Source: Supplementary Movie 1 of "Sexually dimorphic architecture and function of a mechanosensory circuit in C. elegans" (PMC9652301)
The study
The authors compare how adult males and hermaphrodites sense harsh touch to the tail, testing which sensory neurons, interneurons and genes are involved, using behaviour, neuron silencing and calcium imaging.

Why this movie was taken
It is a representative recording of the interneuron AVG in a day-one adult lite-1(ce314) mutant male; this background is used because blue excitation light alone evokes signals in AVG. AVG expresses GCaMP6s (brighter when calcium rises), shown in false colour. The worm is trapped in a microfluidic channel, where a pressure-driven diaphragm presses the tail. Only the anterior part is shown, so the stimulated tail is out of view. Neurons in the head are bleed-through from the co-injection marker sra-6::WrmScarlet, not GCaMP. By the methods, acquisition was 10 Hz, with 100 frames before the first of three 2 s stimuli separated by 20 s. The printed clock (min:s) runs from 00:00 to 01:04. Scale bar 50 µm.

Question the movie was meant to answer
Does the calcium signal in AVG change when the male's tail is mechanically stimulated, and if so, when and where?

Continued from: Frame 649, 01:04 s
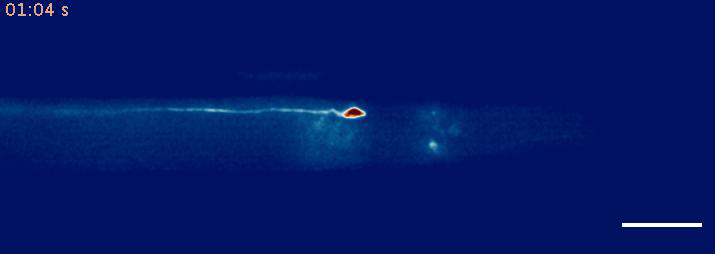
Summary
AVG carries tail input toward the head. Its axon is known to run along the ventral cord to the tail, where in males it receives many sensory inputs (PMC13691947). These probably excite it through chemical synapses or gap junctions, and depolarization then lets calcium in. For the first 10 s AVG stays near a slowly declining baseline while the male bends his head and slides in the channel. The printed label marks presses at 10–12, 32–34 and 54–56 s. About a second into each, GCaMP6s rises in the soma and along 180–200 µm or more of axon, and it keeps rising after pressure ends. The axon peaks about two to four seconds after pressure comes off, then recovers over many seconds, faster in its distant part. The soma looks flat for longer, about 7–9 s, because it is at the display ceiling. Calcium is still well above the starting level when presses two and three arrive, so later responses add to leftover calcium. Each press also makes AVG move 14–17 µm tailward within 1.4 s, but spontaneous recoils, sweeps and lunges evoke no comparable rise.

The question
Yes: AVG calcium rises around all three presses, in both soma and visible axon. The first response is clearest, from dim at 00:00 to bright at 00:12. The most tailward visible axon leads the axon next to the soma by roughly 0.3–0.8 s each time, but the soma itself starts about as early, so this is a gradient rather than a clear wave. Partial recovery at 00:26 and 00:46 precedes the second and third rises, and the soma is again mostly saturated at 01:04. The movie clearly answers whether and when AVG responds, but only partly where, because the tail is hidden. Saturation prevents comparing soma peaks. One male without an unpressed control cannot exclude movement feedback or identify the sensory source.

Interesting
1. AVG activity greatly outlasts each 2 s press: the axon near the soma takes about ten seconds or more to lose half its rise, and the distant axon about six to eight. This could hold a touch-induced state, or reflect sustained sensory input or slow calcium clearance. I am confident of the persistence, not its cause; voltage imaging of AVG, or brief optogenetic activation of it with sensory neurons silenced, would help separate these.

2. The rise becomes clear only about a second into each press, and the tailward axon gets ahead first. Input from the tail may need to accumulate, a thin neurite may simply fill and clear faster, or indicator lag may hide an earlier start. I am fairly sure of the delay and less sure of the gradient; faster imaging of the whole axon with the tail sensory neurons, at varied press length and force, would test this.

3. AVG and the ventral body wall slide relative to the pharynx, so the gap to the head neuron ranges from about 33 to 64 µm, and the axon buckles when the anterior shortens around 47–52 s. The deep tissue glow shifts with the head neuron, which favours real sliding over tilt of that cell. The axon may tolerate strain through slack. I am fairly confident of the sliding, less of its cause; volumetric imaging with pharyngeal, body-wall and axonal markers could measure it.

